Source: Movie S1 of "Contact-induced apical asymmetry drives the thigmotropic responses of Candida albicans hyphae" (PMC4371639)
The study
The authors grow hyphae of this human fungal pathogen in nano-fabricated chambers with shaped obstacles and use live imaging to study how the hyphal tip interacts with surfaces and barriers.

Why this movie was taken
It shows a hypha held in place in a shallow enclosed chamber, 1 µm high, where the pressure of the coverslip, rather than cell adhesion, immobilises the cell. Deeper chambers (1.5 µm), where cells are less held, were filmed for comparison. The strain is not named in the caption; the text implies wild type. Single panel, transmitted light (DIC), no fluorescent marker visible. Yeast cells were spread on patterned silicone elastomer (PDMS) in 20% serum and 2% glucose, sealed under a coverslip and kept at 37°C. The diagonal lines are presumably edges of the PDMS features. The printed clock (h:min:s) runs from 0 to about 1 h 23 min, 82 frames, so about 1 min apart. The red scale bar is hard to read, probably 5 µm.

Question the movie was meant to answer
How do the tip and the rest of an immobilised hypha behave when the hypha meets a barrier?

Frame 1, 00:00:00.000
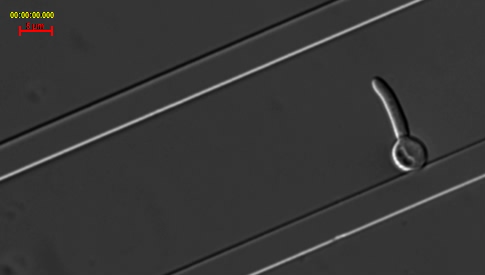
A Candida albicans yeast cell has switched to hyphal growth, as serum at 37°C normally makes it do, and has put out one germ tube. The round mother cell still carries this unbranched tube, which is about 10 µm long if the bar is 5 µm, with near-parallel sides and no obvious constriction where it leaves the mother.

From other work, such a tube extends only at its apex. A Spitzenkörper and polarisome gather secretory vesicles there, delivered along formin-built actin cables, and Cdc42 marks the site. Turgor pushes out the soft new wall at the tip, while the wall behind stiffens and keeps its shape. None of this machinery is resolved here. The relief inside the mother is probably vacuole, which commonly enlarges there as cytoplasm moves into the hypha.

The mother sits against one PDMS edge, and the tube curves gently away from it toward the opposite edge, with roughly 9 µm of open space still ahead of the tip. The tip is therefore free of any visible side barrier, though the roof and floor probably already squeeze the cell. The test is what happens on contact: whether the tip stalls, turns or pushes on, and whether the clamped mother and older tube slide or buckle under the reaction force.

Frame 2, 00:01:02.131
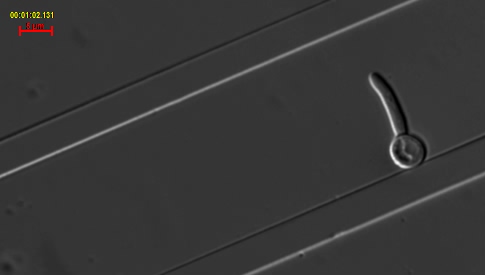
The hypha is still in free apical growth. Measured from its neck with the mother, the germ tube is a few tenths of a micrometre longer, close to the limit of what can be measured over one minute, so the rate is provisional. It would fit the roughly 0.2-0.3 µm/min often reported for C. albicans hyphae at 37°C.

The older tube keeps its curve and width, as expected if new wall is added only at the apex and the flanks have already stiffened. The mother has not slid along the chamber: it and the PDMS edges shift together, so that movement is stage drift. With no side barrier touched yet, this does not test how firmly the coverslip clamps the cell.

The boundary inside the mother, probably vacuolar membrane, has a different outline. Vacuoles do remodel over a minute, but focus also changed, so this may be a different optical plane.

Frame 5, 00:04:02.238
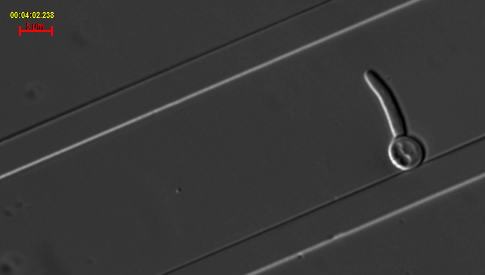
The hypha is still in unobstructed apical growth, and the rate is now firmer. Measured from the neck, the germ tube has gained roughly 0.8 µm in three minutes, or 0.25-0.3 µm/min if the bar is 5 µm, so the earlier provisional estimate holds. The added length lies at the apex and continues the existing gentle bend, while the older tube keeps its width and curve. That fits vesicle delivery still focused on the tip, with no sign of a new growth site.

The mother keeps its place against the PDMS edge once stage drift is allowed for. About 7 µm remains between the tip and the opposite edge, so at this rate and heading contact would come in roughly 25-30 minutes.

The boundary inside the mother changes shape repeatedly although the cell outline stays similarly sharp. This makes real movement or remodelling of the vacuole more likely than focus alone, but without a membrane marker it remains an inference.

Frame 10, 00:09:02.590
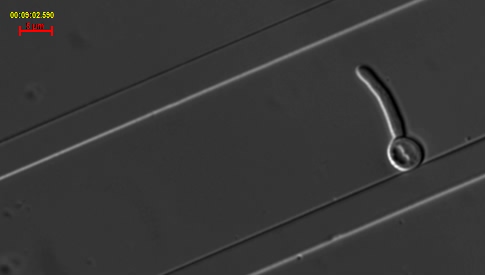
The hypha is still growing steadily at its apex and is now turning as it grows. Measured from the neck, it has added about 1.4 µm in five minutes, or nearly 0.3 µm/min, with no visible pause or burst. The new segment leans further from the old axis, so the tip now heads obliquely toward the opposite PDMS edge instead of almost straight at it. The older tube keeps its shape and the mother its seat, so the turn was made by new wall at the apex rather than by the tube swinging.

Because the tip is still 5-6 µm from that edge, contact with it cannot be the cause. Vesicle delivery probably sits slightly off the tip's centre, placing more wall on one flank. Drag against the roof or floor could also bias it, but neither is visible here.

At this rate and heading, contact would come about 30-35 minutes on the clock, or later if the tip keeps turning.

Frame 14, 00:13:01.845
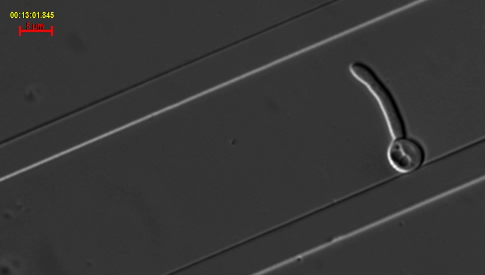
The hypha is still extending only at its apex and still curving. Measured from the neck, the tube gained about 1.1-1.2 µm in four minutes, just under 0.3 µm/min, with no clear pause or burst. The newest segment continues the oblique heading, so the slight bend just behind the apex now lies further back and keeps its place on the tube. That fits wall that stiffens soon after it is laid down, preserving a record of where the tip was pointing. A sustained off-centre bias in vesicle delivery remains the likely cause, with roof or floor friction not excluded.

The older tube has not swung and the mother has not slipped from its edge, but no side barrier has yet pushed back. About 4.5-5 µm remains, so contact is still expected at roughly 30-35 minutes.

Inside the mother, the probable vacuole has become more clearly lobed, and a small round compartment now shows near the neck. This could reflect vacuole fission or a body moving into the optical plane; DIC cannot separate these.

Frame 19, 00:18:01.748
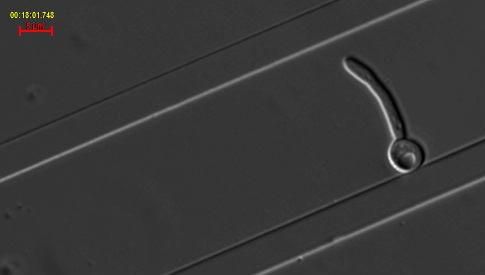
The hypha keeps adding wall only at its apex. It gains about 1.5 µm in five minutes, roughly 0.3 µm/min, with no resolvable pause. The newest segment largely holds its oblique heading, so the turn is no longer clearly sharpening. The bend behind it stays fixed on the older tube, as set wall should. The apex is about 3.5 µm from the opposite edge, so contact should come at about 30 minutes.

The mother stays seated, but its interior rearranges late in the interval. The lobed boundary persists until about 16 minutes, then gives way by 18 minutes to a rounded body on the side away from the neck, surrounded by grainier cytoplasm. Granules also appear in the tube's base. Vacuolar lobes may have rounded up or fused, or the body could be the nucleus; a slight focus change may contribute. The small compartment near the neck came and went, which weakens my earlier vacuole fission suggestion. Growth continued without an obvious change in speed throughout.

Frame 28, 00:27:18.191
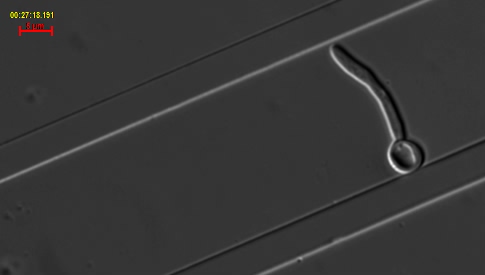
The hypha is still growing freely at its apex and is now just short of the barrier. It adds about 2.8 µm in nine minutes, near 0.3 µm/min, with no clear slowing as it approaches, so contact should come within a few minutes. The newest segment curves slightly back toward the edge, giving the tube a faint S shape. The off-centre bias in vesicle delivery is therefore not fixed on one flank as I suggested, and the drift of the tip looks more like wandering.

A small granule travels up the tube from near the neck, covering roughly 5 µm, faster than the tip itself. This is probably cytoplasm moving toward the apex, though motor-driven transport is possible.

In the mother, boundaries between compartments appear around 20-22 minutes, then give way to one large smooth compartment. That favours vacuoles fusing or enlarging over my nucleus alternative. The mother and older tube stay in place, still untested by any reaction force.

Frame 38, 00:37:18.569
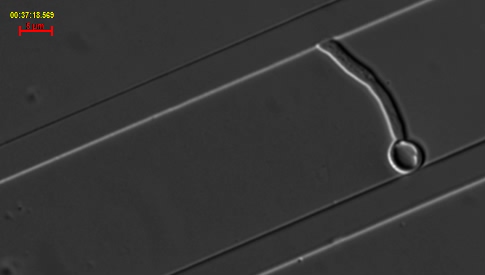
The hypha has reached the barrier, and its growth is being redirected along it. The apex touches the PDMS edge at about 29-31 minutes, as its earlier rate predicted, arriving at roughly 65° to it. The rounded tip then becomes blunt and wedge-shaped. The flank needing the smaller turn advances about 1.5 µm along the edge over seven minutes, while the other flank stays near its first contact point. This advance is slow for the first two minutes, about 0.12 µm/min, and then recovers to about 0.26, so contact costs a brief delay rather than an arrest.

Turgor probably pushes soft apical wall into the unblocked side. The vesicle-delivery site may also be shifting that way, but its markers are not visible. The boundary under the tip bows up to about 0.5 µm past the original edge line, so the hypha probably dents the PDMS slightly; part of that offset may be optical.

The first reaction force neither slides the mother nor buckles the older tube, whose bends stay fixed to within about 0.2 µm. The mother is braced against the opposite edge, which could explain why it does not slide. Bracing cannot explain the straight-held tube: in the companion movie of a 1.5 µm deep chamber, a tube from a similarly braced mother swings by about 3 µm after contact. Coverslip pressure along the tube is therefore likely. The mother's probable vacuole keeps remodelling, as it did before contact, so this is not evidently a touch response.

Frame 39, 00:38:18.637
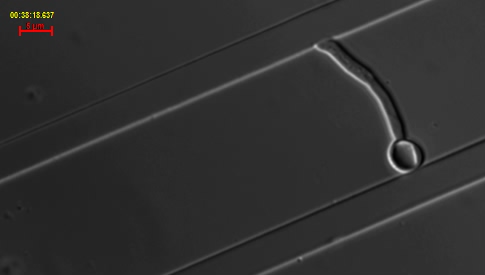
The hypha keeps growing along the barrier, with expansion still confined to the leading corner of its wedge-shaped apex. After allowing for a small stage drift, that corner has gained roughly 0.2-0.3 µm along the PDMS edge in one minute. This is close to the limit of measurement but consistent with the pre-contact rate. The trailing flank stays near its first contact point, so soft wall is probably still yielding on the unblocked side, fed by vesicles now delivered off-centre. Whether the delivery site itself has moved cannot be seen.

The older tube neither bows nor shifts its bends, and the mother remains seated, so continued contact still produces no visible recoil. Bracing against the opposite edge could hold the mother, but not keep the tube from bowing, so something along the tube, probably roof pressure, must be sharing the load.

The mother's large smooth compartment, probably vacuole, now has a more angular boundary. That continues the remodelling seen before contact, and a slight focus or illumination change may exaggerate it.

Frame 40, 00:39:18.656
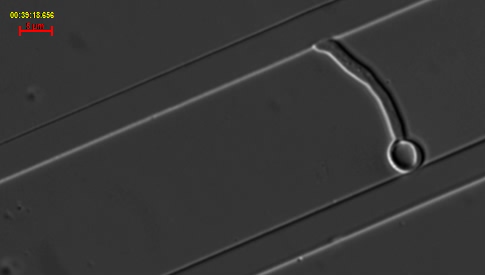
The hypha continues to grow slowly along the barrier, still from the leading corner of its apex. That corner advances about 0.2-0.3 µm along the PDMS edge, again near the measurement limit but in the same direction and at a similar pace to the previous minute. The trailing flank stays put, so the apex is lengthening along the edge rather than spreading both ways. This fits soft wall yielding only on the unblocked side, probably with vesicle delivery now biased there. A passive squeeze of the soft dome and an active shift of the delivery site would still look alike.

The older tube keeps its bends and the mother keeps its seat, so there is still no visible recoil.

In the mother, the angular boundary has returned to a smooth oval. The angular shape was therefore transient, consistent with a flexible vacuole changing shape, though a small focus change could contribute.

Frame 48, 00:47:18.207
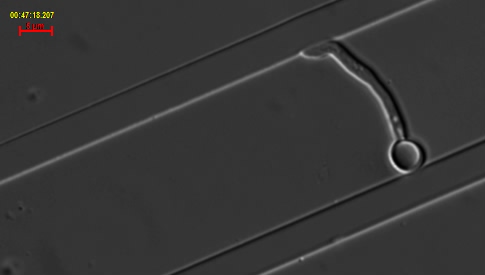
The hypha has completed its turn and now extends along the barrier as a distinct tapered segment. Its leading point advances about 2.6 µm along the PDMS edge in eight minutes, near 0.3 µm/min, so redirection costs little lasting speed. A fixed elbow appears on the inner flank by about 42-44 minutes, marking where wall has set behind the moving growth zone.

The turning hypha bows the barrier most just behind its tip. The boundary there reaches nearly 0.6 µm past the original edge at about 41 minutes, and the bow then follows the growth zone forward, probably a small elastic dent in the PDMS.

The foremost point stays pressed against the edge instead of returning to the middle of the new segment. This weakens simple one-time squeezing of a soft dome and favours vesicle delivery biased toward the surface. Companion Mlc1-GFP movies show the Spitzenkörper at just this leading, wall-side corner, though it is unmarked here and continued pressing could also skew the tip.

The older tube does not bow and the mother stays seated, still braced behind. A granule leaves the neck and moves roughly 3.5 µm up the tube, pausing from about 45 minutes, with another following. The mother's smooth compartment meanwhile nearly fills it, consistent with vacuole expanding as cytoplasm migrates forward.

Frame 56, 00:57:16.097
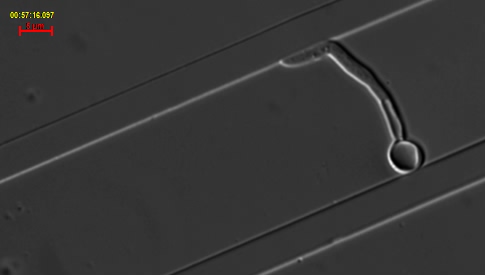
The hypha keeps growing along the barrier while its older end fills with vacuole. The new segment gains about 3 µm beyond the elbow in ten minutes, a steady 0.3 µm/min. Its foremost point still hugs the PDMS edge while the free flank slopes back, so the asymmetry has outlasted the turn by several micrometres. That fits vesicle delivery held toward the surface, though ongoing pressing is not excluded. The barrier springs part of the way back once the tip has passed: the boundary near the elbow settles from nearly 0.6 to about 0.35 µm beyond the original edge line. The hypha therefore probably presses hardest near its growing end.

In the tube's base, the two bodies near the neck lengthen and join at about 52 minutes into one smooth, elongated compartment. Its front moves from about 4 to 7 µm past the neck, roughly matching tip speed. My earlier "granules" there were therefore more likely vacuolar lobes. Vacuole expansion probably helps fill the older hypha as cytoplasm, still grainy around the elbow and in the new segment, moves forward with the tip; in other work, vacuoles fuse and expand to fill the space behind the tip (PMC7554666).

The elbow and older bends stay fixed and the mother remains seated, with no visible recoil.

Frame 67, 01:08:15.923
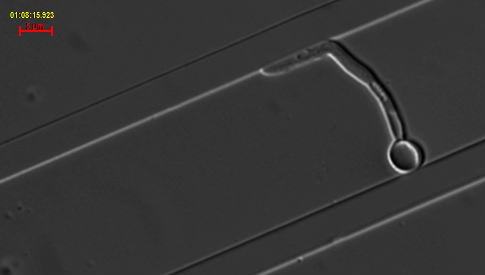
The hypha keeps growing along the barrier, while the front of its basal vacuole breaks into smaller bodies. The tip gains about 3.3 µm in 11 minutes, still near 0.3 µm/min overall. The foremost point stays on the PDMS edge with the free flank sloping back, now roughly 11 µm beyond the elbow. Such persistence favours vesicle delivery held toward the surface over a lingering effect of the first squeeze, though continued pressing would still fit.

The smooth compartment in the tube's base creeps forward by about 1 µm until 64 minutes. By 65-66 minutes a chain of small rounded bodies occupies and extends beyond its front, and it persists at 68. The vacuole has probably fragmented or budded there, but nuclear or other organelle movement is not excluded. No clear septum is visible. Growth holds its pace while the bodies form, then drops to about 0.2 µm/min in the last two minutes, too short a stretch to call a lasting slowdown.

Granules once clustered at the elbow now lie about 3 µm into the new segment, fitting cytoplasm that advances with the tip. The older bends and the mother stay put.

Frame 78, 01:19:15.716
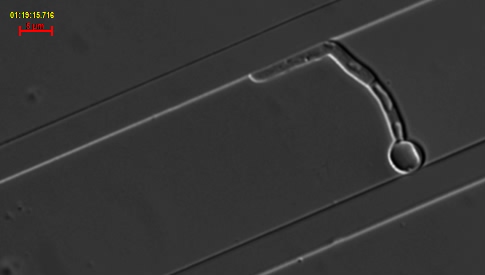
The hypha is still growing along the barrier but has slowed, and it now appears to be partitioning its older tube. The tip gains about 2 µm in 11 minutes, near 0.18 µm/min, after holding 0.3 for most of the movie. The apex grows gradually blunter, though its foremost point still touches the PDMS edge. Less focused vesicle delivery could explain both changes; confinement cannot be excluded.

From about 74 minutes a fine line crosses the tube at its older bend, roughly 10 µm from the neck, and persists. This is probably the first septum, though DIC cannot prove a complete crosswall. It lies close to where the apex stood when filming began. In other hyphae, septins mark the site early near the tip, and Mlc1 leaves the Spitzenkörper for the septum while it forms (PMC4767323). Such diversion could weaken the tip here, but slowing began some six minutes before the line showed.

Behind the line, the bodies resolve into elongated vacuole-like compartments after a brief twisted stage near 72 minutes. A rounded body passes the future site of the line at about 70 minutes, runs about 4 µm beyond it by 75, elongates and stops. It could be a vacuole fragment or a nucleus, which normally enters the apical compartment before septation (PMC4767323).

Granules beyond the elbow hardly advance, so forward movement of cytoplasm has also slowed. The mother and older bends remain fixed.

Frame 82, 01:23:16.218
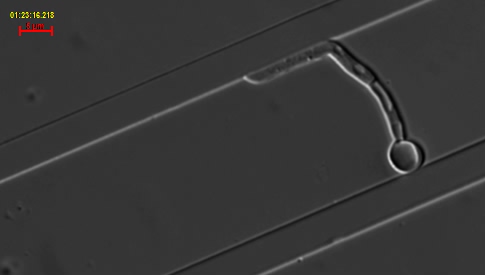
The hypha ends the movie still growing along the barrier, with its apex sharpening again but its speed not recovering. The tip gains about 0.7 µm in four minutes, roughly 0.17 µm/min, the same reduced pace as before, so growth has slowed without arresting. The apex narrows back toward a point on the PDMS edge, which probably means vesicle delivery is refocusing there; its earlier bluntness was therefore transient. In other hyphae, Mlc1 returns to the Spitzenkörper after septal closure (PMC4767323), which would fit, but it is unmarked here.

The line at the older bend keeps its place and sharpens, strengthening the case for a septum, though focus may contribute. Ahead of it, the rounded body changes outline and moves 1 µm or slightly more back toward the line, and another body slips back around the elbow into the older tube, so organelles are not simply carried forward with the tip. The rounded body could still be vacuole or nucleus. Elongated vacuole-like compartments persist behind.

The mother and older bends remain fixed after some 50 minutes of contact. The barrier redirected apical growth without visible recoil. Bracing may hold the mother, but the unbowed tube points to coverslip pressure along its length, with adhesion not excluded.

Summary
The *Candida albicans* hypha is a turgor-driven tube that adds wall only at its apex; in other work, vesicles delivered through a Spitzenkörper and polarisome sustain this. From 0 to about 29 min, the germ tube crossed open space at about 0.3 µm/min. Its heading wandered, leaving fixed bends as the wall stiffened. At 29-31 min the apex met the PDMS edge at roughly 65°, became wedge-shaped and, after about two slow minutes, advanced from its leading corner. By 42-44 min a fixed elbow marked the turn, and the hypha then followed the edge, covering nearly 14 µm from first contact. Its foremost point stayed against the surface. Growth held near 0.3 µm/min until about 66-68 min, then fell to about 0.18 and did not recover by the end.

Behind the tip, smooth compartments, probably vacuole, came to fill the mother and extended into the tube's base by 57 min. They broke into smaller bodies around 65-66 min. One body moved ahead, and from about 74 min a line, probably a septum, crossed the older bend behind it. The mother and older tube never visibly moved within the chamber.

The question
This movie answers the question well for the tip and partly for the rest of the cell. The tip does not retreat or branch. After a brief delay it turns toward the side needing the smaller deflection and keeps growing along the edge (37, 57 and 83 min frames). The boundary behind the tip bows up to nearly 0.6 µm past the original edge at about 41 min and settles to about 0.3, so the hypha probably dents the PDMS slightly while turning; some of the remaining offset may be optical. The mother and older tube neither slide nor buckle, and the tube's bends stay within about 0.2 µm of their place at contact.

Why the cell stays put is better supported than this movie alone allows. The mother is braced against the opposite edge, which could stop it sliding. In the companion movie of a 1.5 µm deep chamber, however, a similarly braced cell's tube swings by about 3 µm after contact. Bracing therefore cannot explain the unbowed tube here, and roof pressure along its length probably does. It is one cell of each kind, with no force measurement, and adhesion was not tested.

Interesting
First, the apex stays skewed against the edge for nearly 14 µm. Companion Mlc1-GFP movies show the Spitzenkörper at the leading, wall-side corner of similar tips, which supports delivery held toward the surface; whether touch moves it or pressing confines it there is uncertain. Another companion movie shows hyphae returning toward their original heading past an obstacle's end, so the deflection is not a permanent reset. Imaging Mlc1-GFP with an active Cdc42 reporter as the tip leaves the barrier, in wild type and *rsr1* mutants, would help.

Second, smooth compartments expand through the mother and tube base while grainy cytoplasm lies farther forward, then fragment shortly before the crossing line appears. In other work vacuoles fuse and expand to fill subapical space, leaving cytoplasm to the apical cell (PMC7554666). I am moderately confident it is vacuole. The body that moves ahead could be an inherited vacuole fragment or a daughter nucleus; a membrane dye such as FM4-64 or MDY-64, with a nuclear marker, would tell.

Third, the tip slows and briefly blunts around septation. Mlc1 is known to leave the Spitzenkörper for the forming septum and return after closure (PMC4767323), so septation may draw on the tip's secretory machinery. Against a simple version, slowing began about six minutes before the line was visible, and speed did not recover when the apex sharpened. Confidence is low from one instance. Filming septin (Cdc10-GFP) and exocyst markers in many cells, with and without barriers, would test the timing.

